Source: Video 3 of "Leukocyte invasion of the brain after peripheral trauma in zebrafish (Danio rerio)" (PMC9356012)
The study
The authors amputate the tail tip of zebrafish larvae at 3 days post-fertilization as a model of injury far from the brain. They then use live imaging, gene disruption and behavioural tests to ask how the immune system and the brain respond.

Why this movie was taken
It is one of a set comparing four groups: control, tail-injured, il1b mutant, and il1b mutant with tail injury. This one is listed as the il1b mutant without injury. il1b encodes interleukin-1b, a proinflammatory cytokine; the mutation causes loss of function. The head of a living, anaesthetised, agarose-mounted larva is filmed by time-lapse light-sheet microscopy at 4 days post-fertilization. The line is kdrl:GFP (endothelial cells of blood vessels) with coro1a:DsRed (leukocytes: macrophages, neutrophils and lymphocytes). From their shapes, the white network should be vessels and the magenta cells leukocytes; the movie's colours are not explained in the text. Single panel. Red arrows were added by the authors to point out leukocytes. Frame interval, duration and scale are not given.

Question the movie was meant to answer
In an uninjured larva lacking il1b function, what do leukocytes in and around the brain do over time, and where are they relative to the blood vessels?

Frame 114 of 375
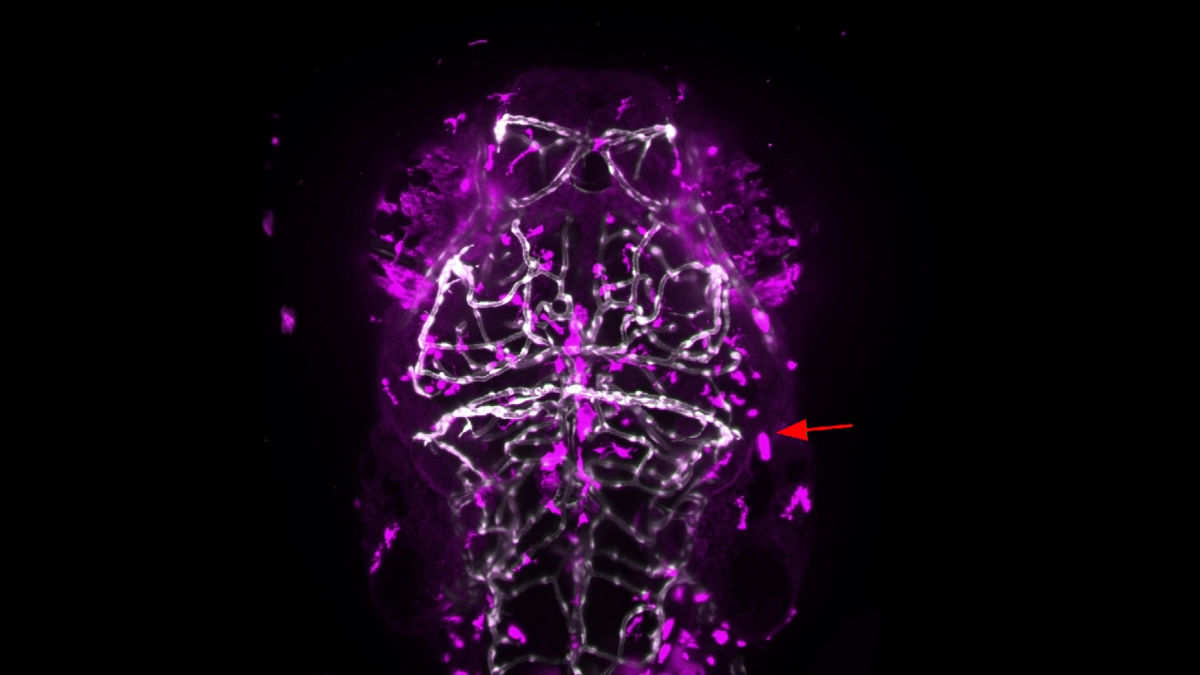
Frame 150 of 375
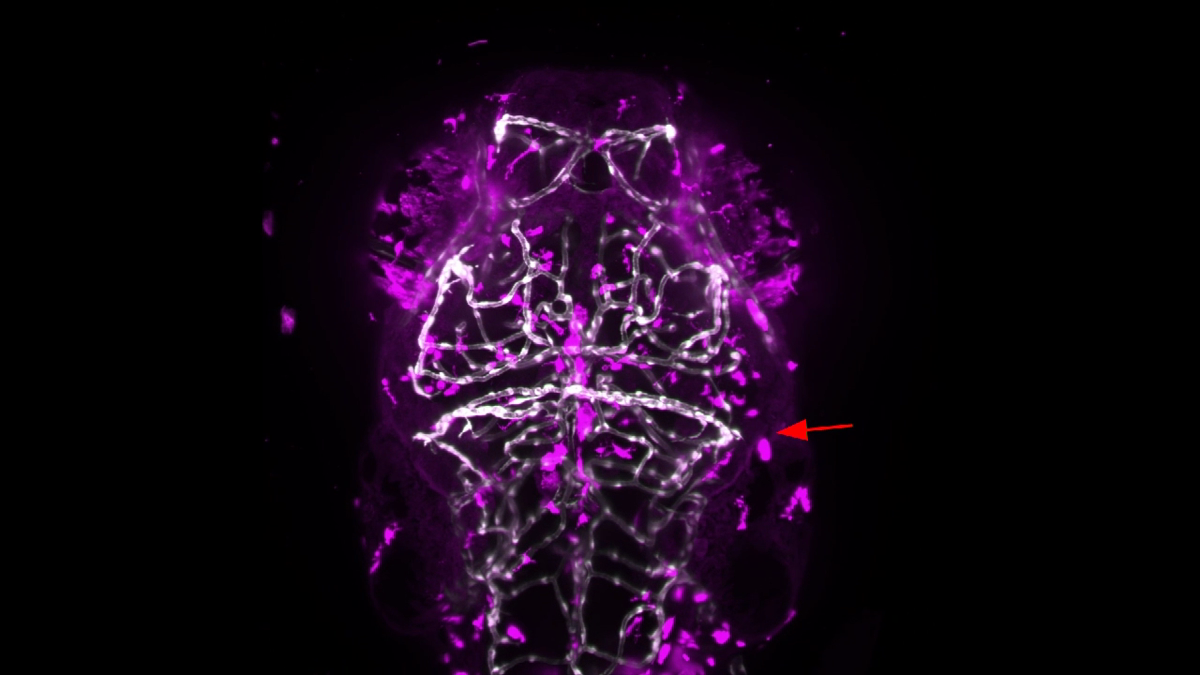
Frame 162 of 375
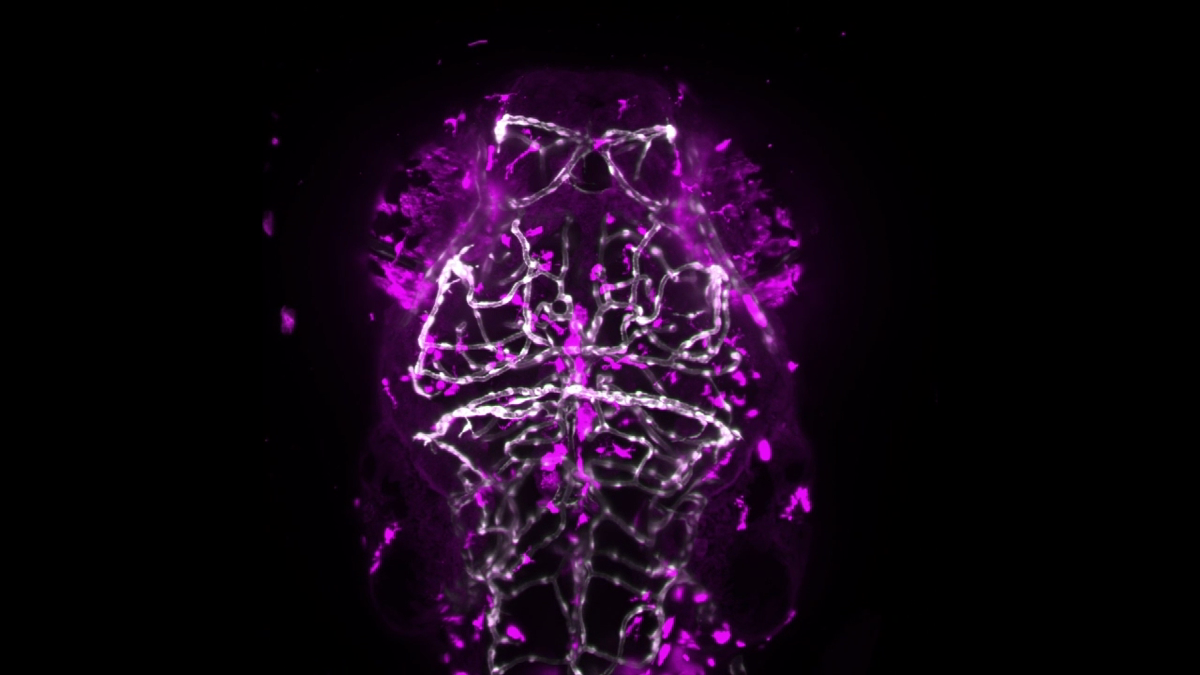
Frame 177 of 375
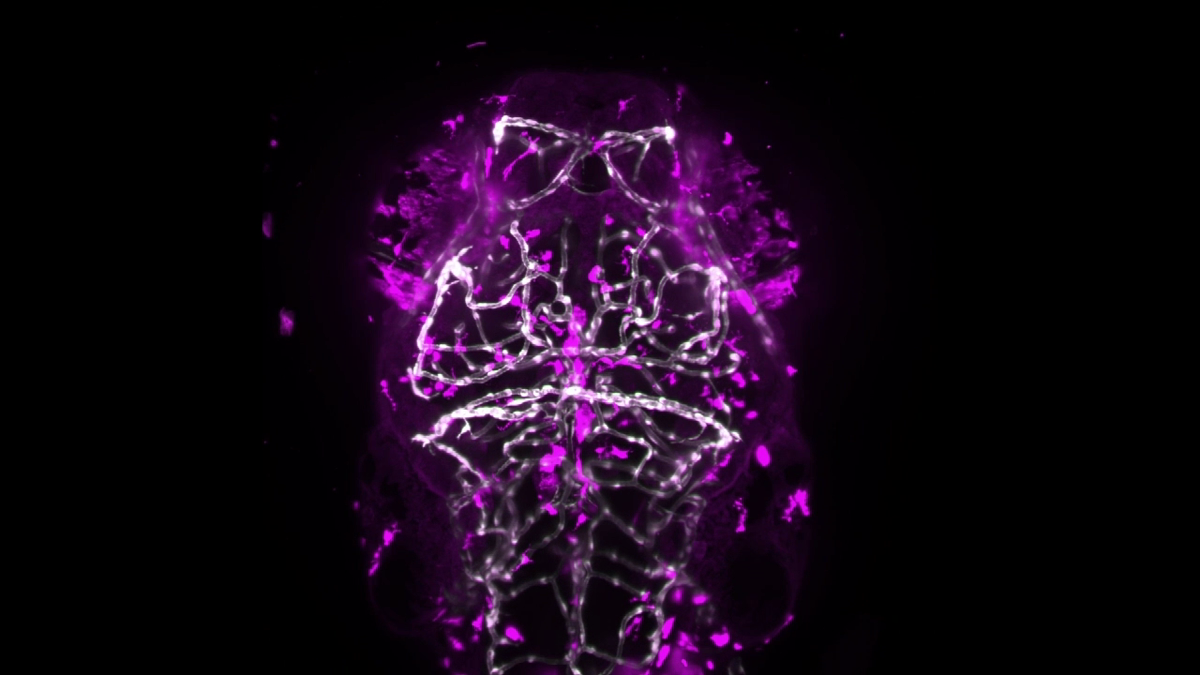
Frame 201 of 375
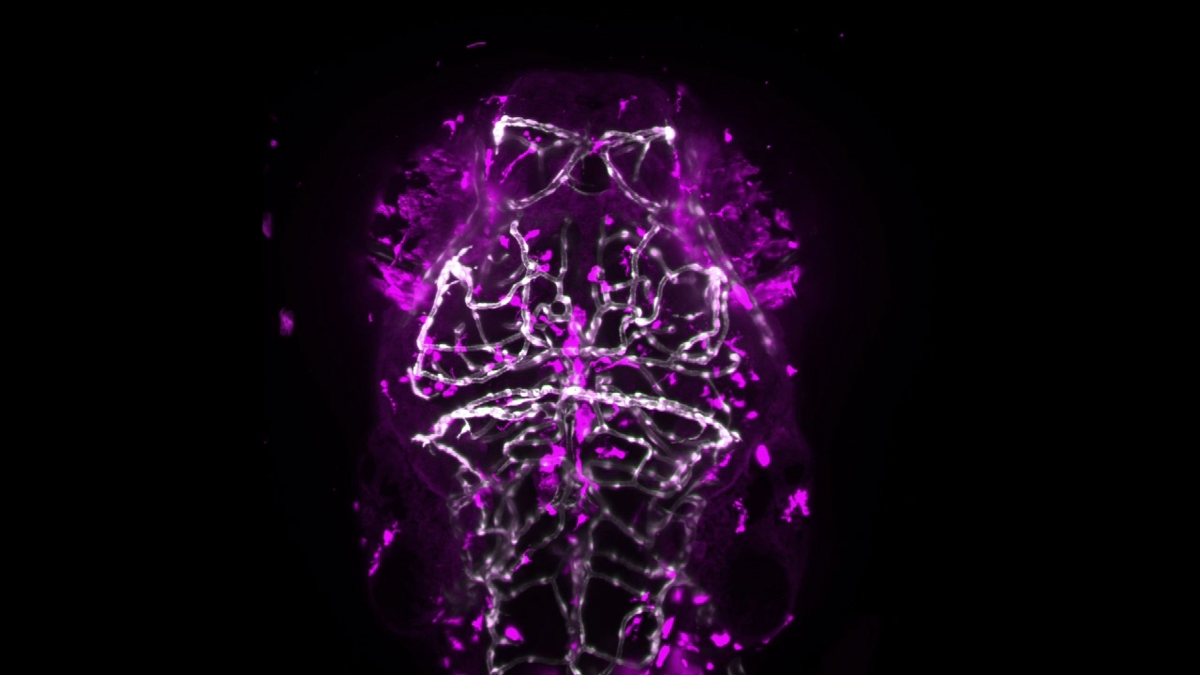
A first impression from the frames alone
Leukocyte patrols one vessel in both directions, pausing at the turn. Seen: the cell lengthens and moves toward the eye until about frame 227. It stretches rearward, becomes compact and pear-shaped by 254-275, then crawls away from the eye past its starting point, while the kdrl:GFP vessel hardly shifts. Established: patrolling monocytes and perivascular macrophages can crawl along endothelium independently of blood flow. Inference: a reversal on one track rules out simple carriage by steady flow and suggests adherent, endothelium-guided crawling that does not need il1b or a wound. Rounding at the turn suggests loss of one front before a new one forms. The projection cannot tell whether the cell is in the lumen or outside it.

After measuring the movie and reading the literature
Immune cell shuttles along vessel behind the eye
In one uninjured zebrafish larva lacking il1b, one immune cell behind the eye moved back and forth along the line of a blood vessel and ended beyond its starting point, but a flat movie cannot show whether it was in, on or just beside the vessel.

What cannot be decided comes first: this is a flat projection of one larva, so whether the cell is in the vessel, on it or merely near it is untested, as are its type, its guidance and any role of il1b.

What is seen is that one leukocyte behind the eye (1 of 1 tracked) goes back and forth along the line of a blood vessel. The movie has about 30 true timepoints in 375 frames. After alignment to the vessel, endothelial nuclei stay within 3 px, while the cell moves 10 px away from the eye, 37 px towards it and 47 px away again, ending beyond its start. The first reader missed the small initial turn. The cell lengthens as it sets off, sends a process rearward near the main turn and is short afterwards. At the turn it touches a fixed magenta object, which contaminates the outline for about half the movie, so the exact turning point and pear shape are less secure. Consecutive outlines overlap by at least 0.55, or 0.45 at a stricter threshold, so one cell is likely but not certain. The arrow marks another cell.

Reversal relative to fixed nuclei, with shape change, argues for active crawling and against drift or steady flow. It does not show that endothelium guides the cell. In timepoints free of the fixed object the cell lies a little medial to the vessel, which mildly favours outside the wall; the lumen remains possible. A nerve, lateral line or tissue plane on the same line could be the track.

Other movies help little. In the injured larva, cells beside and beyond the same vessel move away and back, but two fuse and split. In the uninjured control and the injured mutant, cells near this vessel look almost still.

The passages I read in the paper do not describe the behaviour; they say no leukocytes were found to move in or out of vessels, and Fig. 4e is cropped to the arrowed cell. The time unit is undefined: Fig. 4e implies about 30 s or 30 min per timepoint, and scant vessel change and Fig. 6 favour seconds. Only then would the speed fit known crawling leukocytes.

Patrolling monocytes on mouse endothelium and zebrafish macrophages patrolling near the lateral line are known. This is a clear but single example of a familiar behaviour. The z-stacks, a luminal dye and a macrophage marker would decide the rest.

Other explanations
Crawling inside the lumen, the strict patrolling reading (about 35-40%). For: long axis follows the vessel and width is similar. Against: medial offset; lumen and flow not seen; the authors say no leukocytes were found to move in or out of the bloodstream or vessels, which does not exclude a cell staying inside.
Guidance by another structure on the same line, such as nerve, cranial lateral line, muscle or skin plane (about 25-30%, part of the outside-wall share). For: single projection; zebrafish macrophages crawl and patrol along the lateral line. Against: the path follows the vessel over about 60 px. No nerve marker, untested.
Two cells before and after the turn (about 10%). For: coarse sampling; a fixed magenta object meets the cell at the turn and inflates overlap there. Against: cell edges move continuously, and the fixed object is visible before and after.
Stage drift or vessel motion (under 2%): nuclei move no more than 3 px after registration.
Passive oscillation by flow or twitch (under 5%): several same-direction steps with shape change argue against it.
Effect of il1b loss: cannot be tested; one cell, one mutant larva, no sibling count.

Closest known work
Nearest opened: PMC9285731, light-sheet tracking of zebrafish macrophages in stay, patrol and flash classes; patrolling cells turn often, and macrophages crawl along the lateral line. Same: larval zebrafish, back-and-forth near a linear structure. Differs: injured trunk, nerve and interneuromast track. Left as new: one coro1a+ cell doing so along the line of a retro-orbital vessel in an uninjured il1b mutant.
PMC8485030 (opened): review of patrolling monocytes crawling on the luminal endothelium, near 10 um/min in healthy mouse tissue. Same: turning, at rest. Differs: mouse, lumen established. With 30 s timepoints and the printed 20 um bar (about 0.8 um/px, my estimate) this cell's median step is about 3.5-4.5 um/min and its peak about 20, which is compatible; with 30 min timepoints it is 60-fold slower and not like patrolling.
PMC12916771 (opened): perivascular macrophages mediate wound-induced vessel leak in zebrafish; the passages read do not describe shuttling.
PMC5423774 (search summary only): macrophage-like perivascular cells on zebrafish brain vessels.
PMC10503216 (search summary only): neutrophils crawl against flow through ICAM-2.

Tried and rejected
1. First tracker jumped to the eye-side magenta band after timepoint 22; replaced by a straightened vessel strip within 13 px of the axis.
2. Threshold 110 merged with the fixed object and gave a false end point; 140 and 170 agree.
3. Drift as the cause: rejected with registered nuclei.
4. Lumen or outside from lateral extents: not decisive; timepoints 12-26 dropped because the neighbour biases them.
5. Dating by vessel growth: affine scales within 1-2%, nuclei matched with 1.6-2.3 px residual; favours minutes, not proof.
6. Comparing reversals across groups: abandoned; one larva per movie and fused blobs in Video 2.

